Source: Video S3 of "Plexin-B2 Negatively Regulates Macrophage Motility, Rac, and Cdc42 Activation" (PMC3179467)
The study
The authors ask what the cell surface receptor Plexin-B2 does in mouse immune cells, comparing macrophages with and without it. Because Plxnb2−/− mice do not survive after birth, irradiated mice were given Plxnb2−/− or wild type fetal liver cells, and macrophages were grown from their bone marrow in L929 medium.

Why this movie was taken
It is one of four time-lapse movies (wild type or Plxnb2−/−, sham or M-CSF treated). This one shows Plxnb2−/− macrophages, sham treated (warmed DMEM only); the frame label reads "KOnotrt", cell name "BMMac". Cells were plated on glass bottom dishes in complete DMEM and rested overnight. Single panel, phase contrast (label "Ph"), grey scale, no fluorescent marker, 20× objective, Nikon Biostation. One frame every 5 min, 31 frames, printed clock from 0h 00m 01s to 2h 30m 00s. Scale bar 10 µm. Cells in such movies were tracked by hand in ImageJ to score velocity.

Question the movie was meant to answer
How do macrophages lacking Plexin-B2 behave and move on glass without added stimulation?

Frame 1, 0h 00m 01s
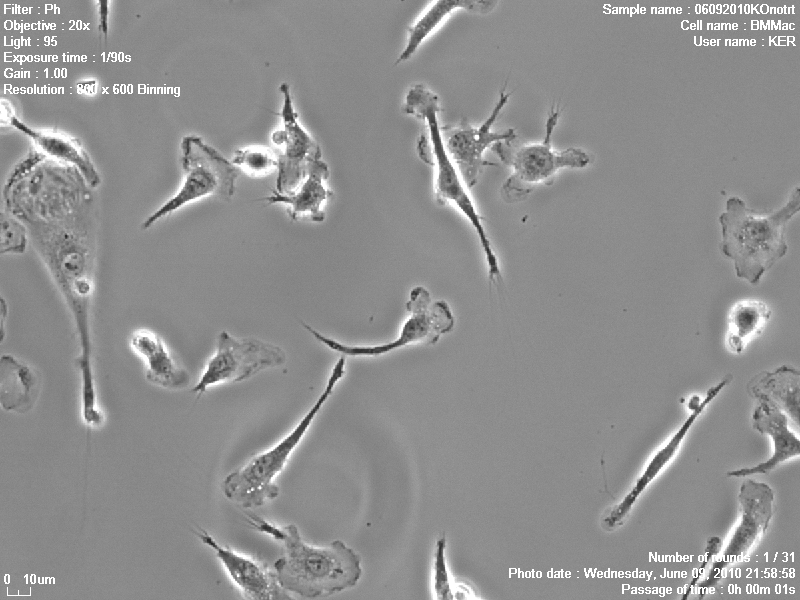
These are mouse bone-marrow macrophages lacking Plexin-B2, crawling cells that have rested overnight on glass and now receive only warmed medium. A macrophage normally moves by polymerising actin under Rac and Cdc42 control to push out a thin lamellipodium, gripping the substrate through integrins, and using Rho-driven myosin contraction to pull its rear free. M-CSF acting through its receptor strongly stimulates ruffling and migration. In other cells, B-class plexins bind semaphorins and feed into this machinery, acting as GAPs for Ras-family GTPases and recruiting RhoGEFs. The movie therefore asks how these cells behave without the receptor and without an added stimulus.

The cells are already adherent, and many are polarised: several spread a thin, ruffle-edged lamella at one end and taper to a narrow tail at the other, with the nucleus between. Fine fibres trailing from some tails are probably retraction fibres, which would mean those cells had recently pulled back or moved on. Other cells are spindle-shaped or have several protrusions, and a few are compact and bright-edged, so weakly spread. One giant cell with a long tail is far larger than its neighbours. Losing Plexin-B2 evidently does not prevent adhesion or polarity, but one frame cannot show speed, and wild type is not here for comparison.

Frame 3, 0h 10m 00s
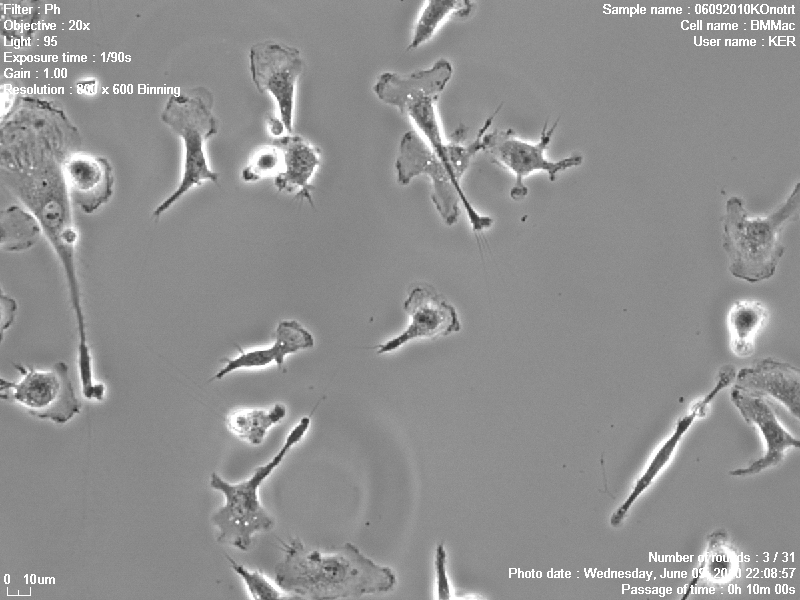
Without Plexin-B2 or added M-CSF, these macrophages crawl actively, so neither is needed for front protrusion or rear release. In the long cell of the upper cluster, a small leading tip widens into a two-lobed lamella, as Rac/Arp2/3-driven actin branching probably would produce, while its tail draws in. Fibres remain along the tail's former path, supporting the earlier retraction-fibre reading. A neighbour opens a narrow process into a fan and pulls out of its cell group.

Front and rear are only loosely coupled. The central curved cell withdraws most of its tail, probably by myosin contraction and adhesion release, yet its body barely advances. Motility also varies: one compact, bright cell travels more than its own length, so weak spreading does not mean inactivity, and even the giant cell advances. Another bright cell and the long spindle on the far side hardly move. Serum or residual growth factor may sustain this activity; wild type is needed to judge speed.

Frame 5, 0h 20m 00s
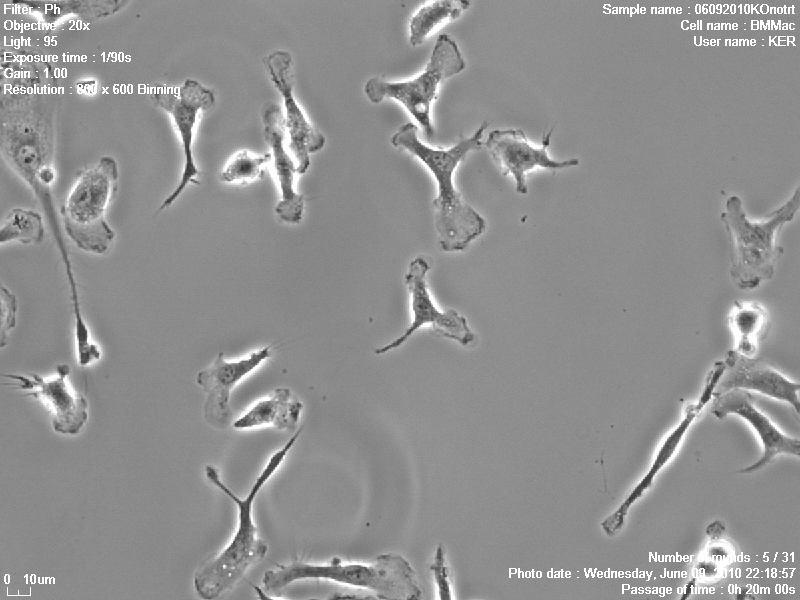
Without Plexin-B2 or added M-CSF, these macrophages can quickly reverse polarity, so much of their motility goes into changing direction. The small cell left of the central curved cell first collapses its lamella to a compact end while its former tail sprouts a small tip. That tip then becomes a broad lamella, and the old front becomes a tail trailing fibres. Probably Rac activity and actin branching relocate while Rho-myosin contraction takes over the old front, though its trigger is unseen. The curved cell instead stretches into three arms, two lamella-tipped and diverging, suggesting competing fronts rather than net travel.

Rear release is jerky. The upper cluster's long cell shortens its tail slightly, then withdraws it by tens of micrometres within five minutes, consistent with adhesions failing under tension. The bright round cell beside the giant flattens and extends a lamella, so rounding can be a transient state. The far-side spindle remains nearly stationary.

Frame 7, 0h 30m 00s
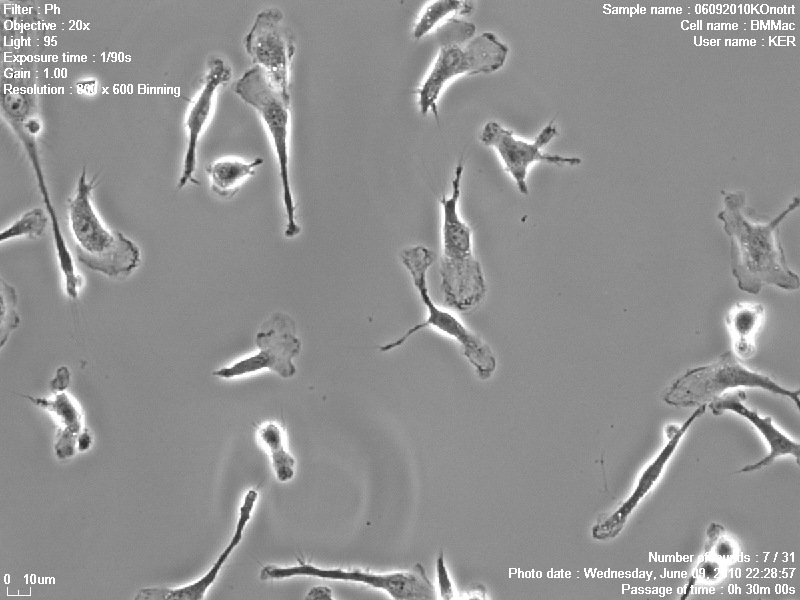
Several macrophages are resolving competing protrusions into a single front-rear axis, so their stretched, branched shapes can be transitional. The Y-shaped cell above the central curved cell merges or withdraws its two rear arms into one tail while its nucleus and lamella advance together by tens of micrometres. The branched cell near the top also consolidates into one fan, perhaps because the dominant front claims limited actin machinery or raises membrane tension. The curved cell still has three arms, but its body shifts toward one front as another arm thins.

The small cell left of it reverses again: its broad front rounds up, leaving a thin link to a tiny new lamella, then the body transfers into that fan. Plexin-B2-null cells can therefore repolarise repeatedly within minutes, costing persistence.

The giant cell draws in its tail, leaving retraction fibres, as its nucleus advances. The far-side spindle is no longer stationary at its rear: that end withdraws while its front barely moves, and a neighbour spreads a lamella beside it.

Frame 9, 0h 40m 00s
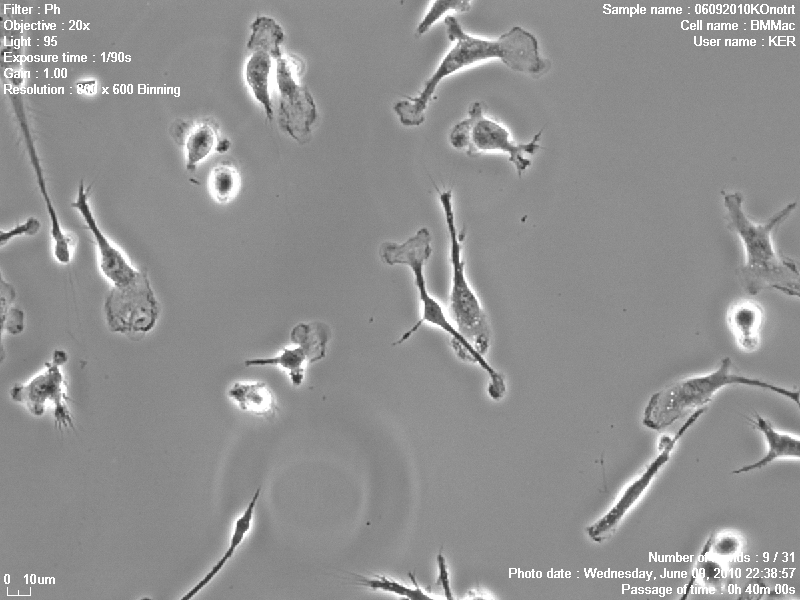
Polarity remains unstable in these Plexin-B2-null macrophages, so a dominant front is often temporary. Near the top, a cell turns its spiky tail into a second lamella and stretches between opposed fronts, probably because Rac-driven actin assembly restarts at the old rear. The central curved cell reverses its apparent choice: its lower front collapses to a thin, bulb-ended process while the opposite fan widens. The Y-shaped cell's lamella comes to overlap that arm, so contact may contribute, but the arm was already thin when they met.

Rear release stays uneven. The upper cluster's long tail and one at the bottom edge withdraw about 33–35 µm in the first five minutes, then about 19 and 14 µm. By contrast, the cell beside the giant advances its nucleus and turns its lamella while its rear stays nearly anchored, so it stretches. Curved folds in that lamella are probably dorsal ruffles, possibly leading to macropinocytosis.

Below the upper cluster, one small cell rounds up completely; detachment, transient contraction or early mitosis could explain this.

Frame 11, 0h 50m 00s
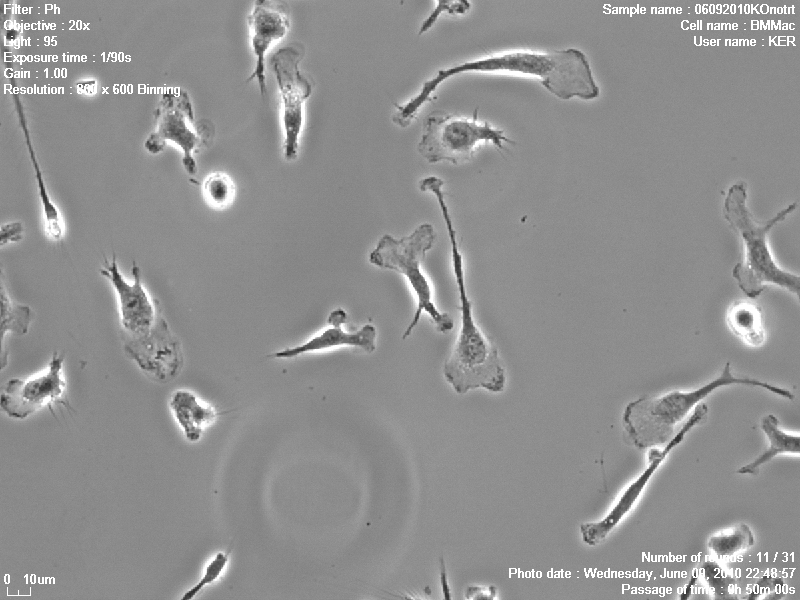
Opposed fronts now resolve into one in several of these Plexin-B2-null macrophages. The top cell's left-hand lamella persists for five minutes, then narrows into a tail while its other fan and body advance. The central curved cell withdraws its bulb-ended arm nearly 40 µm from under or over the Y-shaped cell's lamella, and its body moves into the widening upper fan, confirming the choice seen earlier.

The cell beside the giant shows how front and rear differ. Its lamella advances fairly steadily, about 10 µm per five minutes, while its formerly anchored tail retracts about 25 µm in the first five minutes and much less afterwards, as expected if adhesions fail under built-up tension. Its lamellar folds fade and re-form, supporting transient dorsal ruffles.

Reversal continues: one of the paired cells near the top swaps its lower lamella for an upper one within five minutes. The Y-shaped cell's tail tip also broadens, possibly as a rival front. The fully rounded cell neither divides nor respreads, so its cause remains open.

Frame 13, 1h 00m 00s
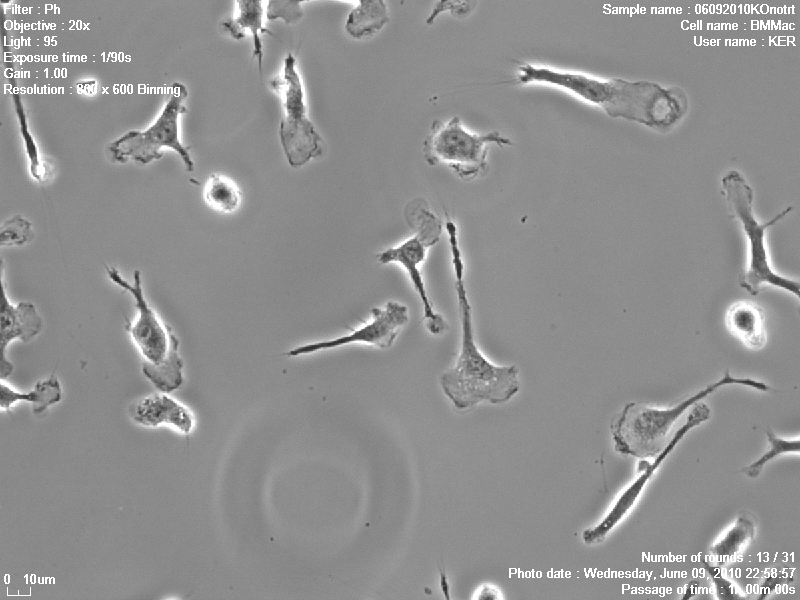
Persistence now differs sharply between cells, although all lack Plexin-B2. The top cell, having settled on one front, runs: its front gains roughly 18 µm per five minutes while its tail retracts even faster, so extension and release are better coupled than before. A pale-centred ring enlarges in its lamella, perhaps a circular dorsal ruffle or large vacuole.

The nearby paired cell reverses yet again, holding lamellae at both ends before the upper one becomes a tail, consistent with Rac activity moving between poles. The Y-shaped cell's rival tail front fails, collapsing and then retracting as its main lamella broadens. The central curved cell's front splits; one lobe shrinks to a spiky process while the other extends.

The fork-tailed cell at left stalls as its nucleus advances, shrinking its lamella. Stalling precedes its close approach to a neighbour, so contact probably did not start it. That neighbour rounds and respreads within ten minutes, so rounding is rapidly reversible here.

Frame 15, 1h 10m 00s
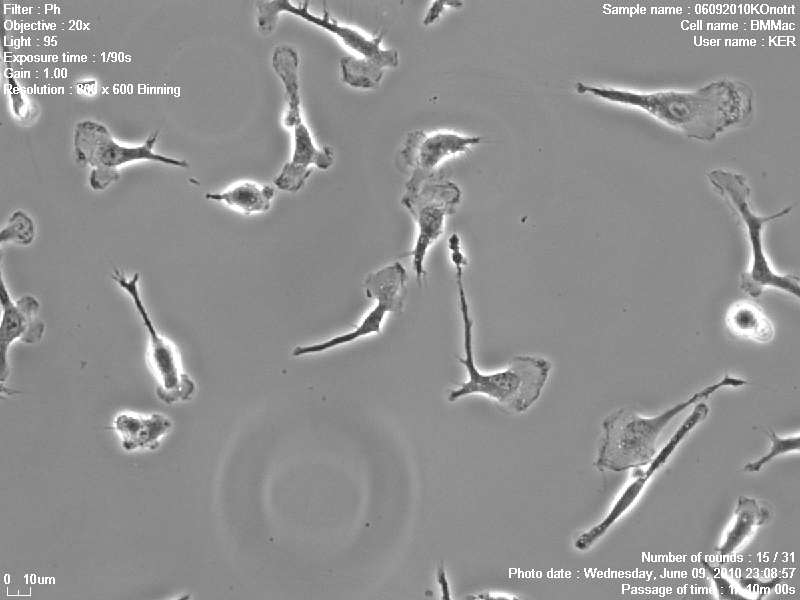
The cell that had rounded up below the upper cluster respreads without dividing. It pushes out a ruffle on one side within five minutes, then becomes a spindle with a short tail. A completed mitosis is therefore unlikely, and transient contraction or loosened adhesion fits better.

The running top cell's front advances about 14 µm per five minutes, but its tail retracts about 20 µm and then almost stalls. Front and rear thus match over ten minutes without being tightly coupled. The pale ring in its lamella has gone by the end, favouring a circular dorsal ruffle over a stable vacuole.

The Y-shaped cell turns by splitting its broad front into two lobes: one collapses to a thin process while the other carries the body sideways, as if the lobes competed for actin assembly. The remaining cell of the upper pair regrows a lamella at its tail, opposing its front once more.

The fork-tailed cell's neighbour withdraws roughly 26 µm, then returns about 15 µm, so any contact repulsion is brief; spontaneous reversal explains it equally well.

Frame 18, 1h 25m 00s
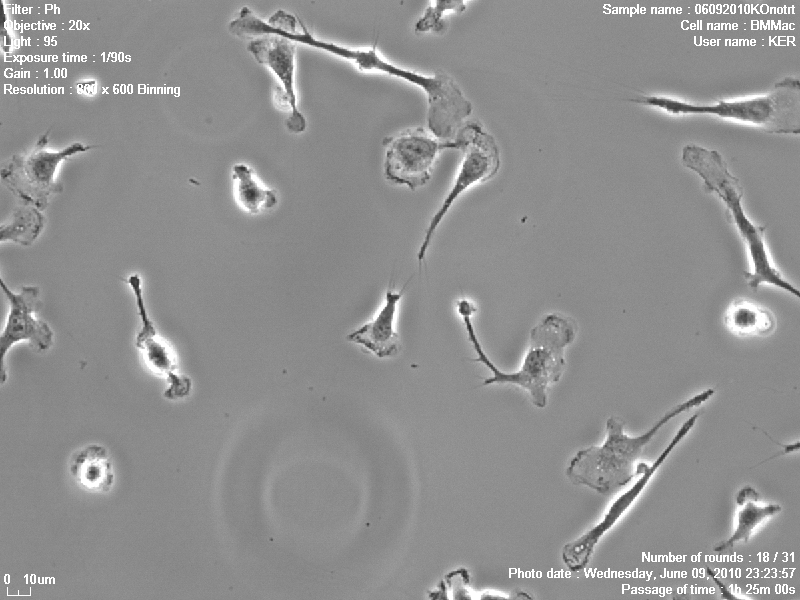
Polarity collapse comes before relocation in the macrophage left of the Y-shaped cell. Its upper lamella reaches the central curved cell's tail, collapses within five minutes, and the cell stays thin and kinked for another five. It then withdraws its old tail and spreads a lamella below, leaving retraction fibres at its former front. Rac-driven actin assembly probably stops at one pole before contraction and new assembly reorganise the other; contact with the passing tail could be the trigger.

Other retreats may also follow contact. The elongated cell above the recently respread bright cell draws its lower end away after their tips meet, while the bright cell withdraws its protrusion and rounds, then begins respreading. Coincident spontaneous reversal is possible, since the upper cell's lower lamella was already narrowing. In the touching pair nearby, the curved cell slides past while the other becomes a nearly round disc, ruffling around its edge with one thin process left: adherent but weakly polarised.

The Y-shaped cell's tail now retracts steadily, roughly 10 µm per five minutes, so rear release is not always jerky.

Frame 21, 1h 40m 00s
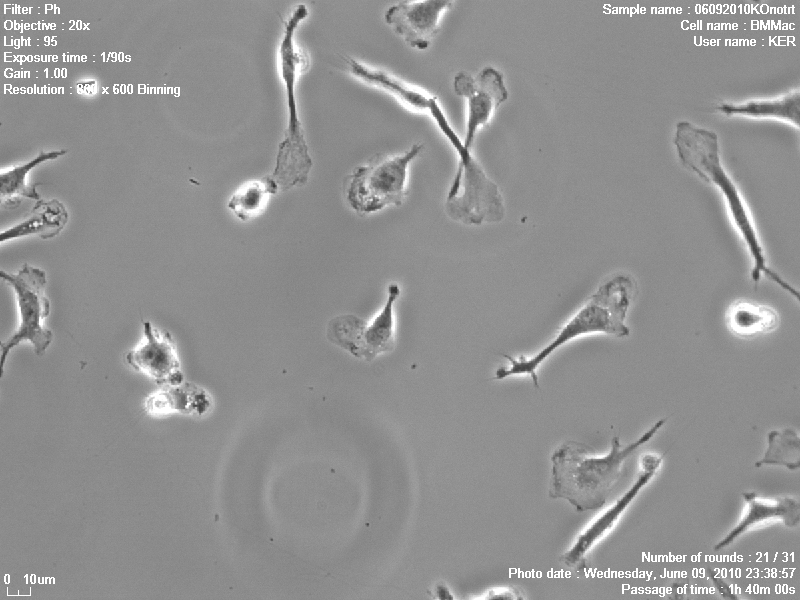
Contact does not reliably stop or turn these Plexin-B2-null macrophages. The long cell that entered from the top edge meets the central curved cell, passes across it and opens into a fan beyond, while the curved cell crawls the opposite way. The long cell's tail stays almost fixed for ten minutes as it stretches to about 140 µm, then withdraws nearly 50 µm in five, again as if adhesions fail under tension. The elongated cell that had retreated from the bright cell regrows its lower lamella and meets it again, weakening the case for lasting contact repulsion.

At left, a compact cell breaks symmetry and crawls about 20 µm per five minutes into the fork-tailed cell, now a bright spindle. It then slows and ruffles sideways, while the spindle shortens and protrudes in several directions, so this contact may redirect both.

Repolarisation can be faster than described so far: the cell left of the Y-shaped cell reverses twice within ten minutes. The disc-shaped cell also regains a front and tail.

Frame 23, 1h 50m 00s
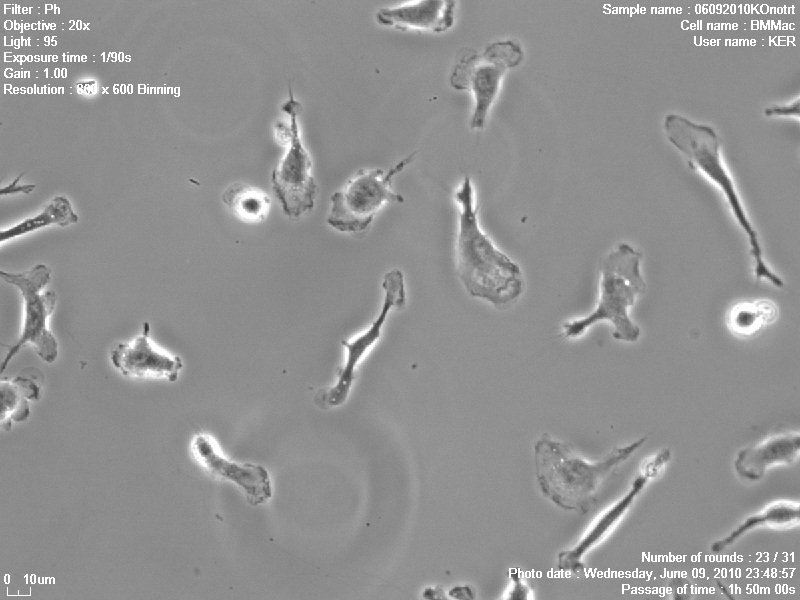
Contact affects these Plexin-B2-null macrophages unequally. The bright cell touching the elongated cell rounds up completely within five minutes, as it did after their first meeting, then starts a small lamella on its free side. The elongated cell meanwhile withdraws its far tail and keeps advancing past it. Repetition strengthens the case that touch triggers contraction or de-adhesion in the bright cell, though two encounters cannot exclude coincidence. At left, the compact cell is the one that leaves: it repolarises and crawls nearly 40 µm with its lamella pointing away from the fork-tailed cell, which stays in place, held by a short tail stub and ruffling on several sides.

The long cell that crossed the curved cell shortens as its tail retracts about 40 then 35 µm per five minutes, while its front gains about 20 each time. Its body flows into the fan, so rear release can be sustained, probably by myosin contraction as adhesions fail in sequence.

The cell left of the Y-shaped cell sprouts a lamella from its tail and stretches between opposed ends. The Y-shaped cell again splits its front as its tail retracts.

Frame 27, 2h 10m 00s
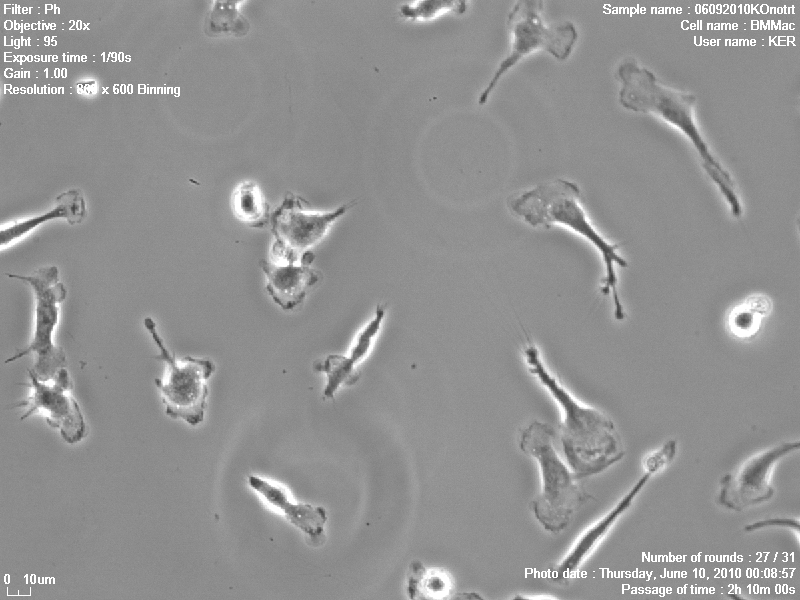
Rear anchorage now limits several of these Plexin-B2-null macrophages, while their fronts keep extending. The elongated cell beside the round bright cell advances only about 10 µm per five minutes. Its rear first grows back some 20 µm along its old track, so its tail becomes a long tether. A small rounded body the cell has carried since early on, perhaps a dying cell or fragment, sits partway along it. The tail then withdraws about 35 and 50 µm in successive five-minute steps, carrying the body with it in the second, as if its last adhesions fail under myosin tension. The fork-tailed cell at left also moves away from a fixed tail tip. By contrast, the long-tailed cell at far right advances and retracts at similar rates, so good coupling is possible.

The Y-shaped cell turns one of its opposed lobes into a broad front and the other into a forked tail. The long cell that had crossed the curved cell crawls about 80 µm and spreads over another cell's side tail; that cell was elongating before contact, so touch is not clearly the cause. The bright cell stays round after its neighbour's body passes, and one small lamella fails, so contact alone probably does not explain its rounding.

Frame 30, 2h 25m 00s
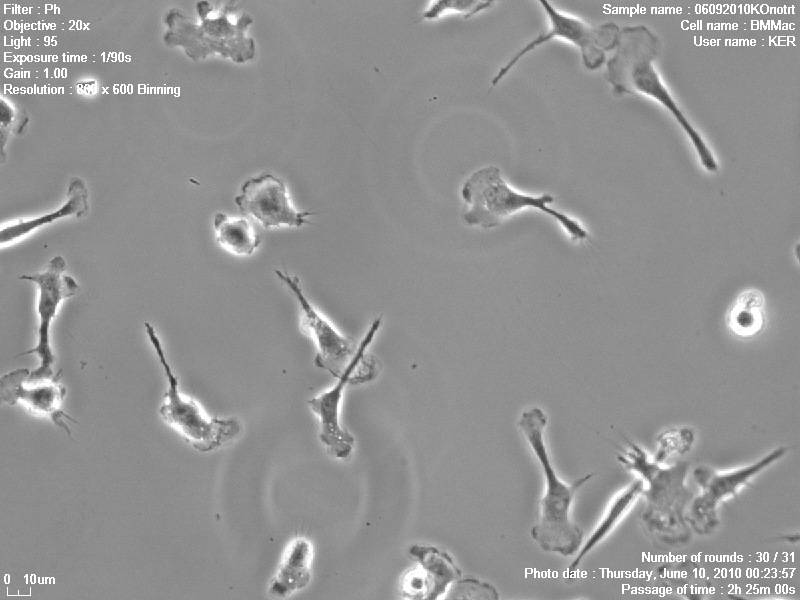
Breaking away from neighbours or crossing them does not stop these Plexin-B2-null macrophages from polarising. The elongated cell, last seen touching the bright cell's disc-shaped neighbour, breaks free within five minutes, turns its ruffled margin into one lamella and a tail, and travels roughly 35 µm. Its lamella then overlaps another cell's thin tail. At lower right, the long cell, now broad, crosses the far-side spindle and reopens a broad lamella beyond it, with several spiky tails still behind.

The bright cell respreads a short, all-round ruffle beside its neighbour, further weakening contact as a sufficient cause of rounding.

The fork-tailed cell at left keeps its tail tip fixed for all 15 minutes, so its tail stretches as ruffling narrows to one front. The Y-shaped cell instead retracts about 18, 14, then 4 µm per five minutes while its front gains 4–9 µm each time, consistent with adhesions yielding intermittently. In the left-hand pair, the lower cell's front collapses into a beaded tail as a new lamella forms sideways, probably through relocated Rac activity.

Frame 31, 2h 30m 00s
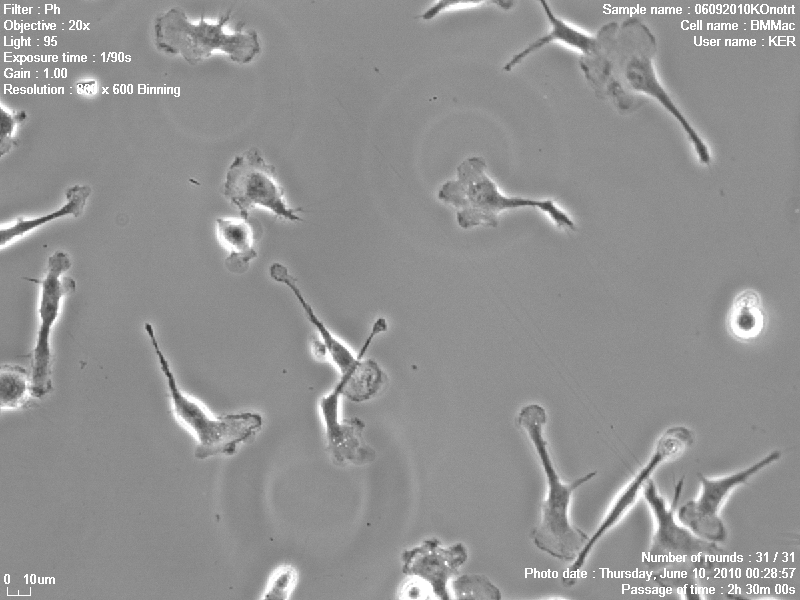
Old rears turn back into fronts as the movie ends, so polarity in these Plexin-B2-null macrophages stays unstable. The elongated cell in the central crossing pair opens a small rounded lamella at its former tail tip while its opposite front persists; its partner's tail tip also swells. Rac-driven actin assembly has probably restarted at both tips.

At left, the paired cell's lower end broadens as its neighbour withdraws its beaded tail and rounds. The bright cell extends a lamella on its free side, again without dividing. The fork-tailed cell extends its front by about 10 µm with its tail tip still anchored, whereas the Y-shaped cell's rear retracts again, about 8 µm, supporting intermittent release.

At lower right, the large cell draws in its spiky tails and moves on, leaving the spindle extended with a lamella at its upper end; that upper lobe probably belonged to the spindle, not the large cell. Unstimulated crawling therefore lasts all 150 minutes, but whether losing Plexin-B2 changes its speed requires wild type.

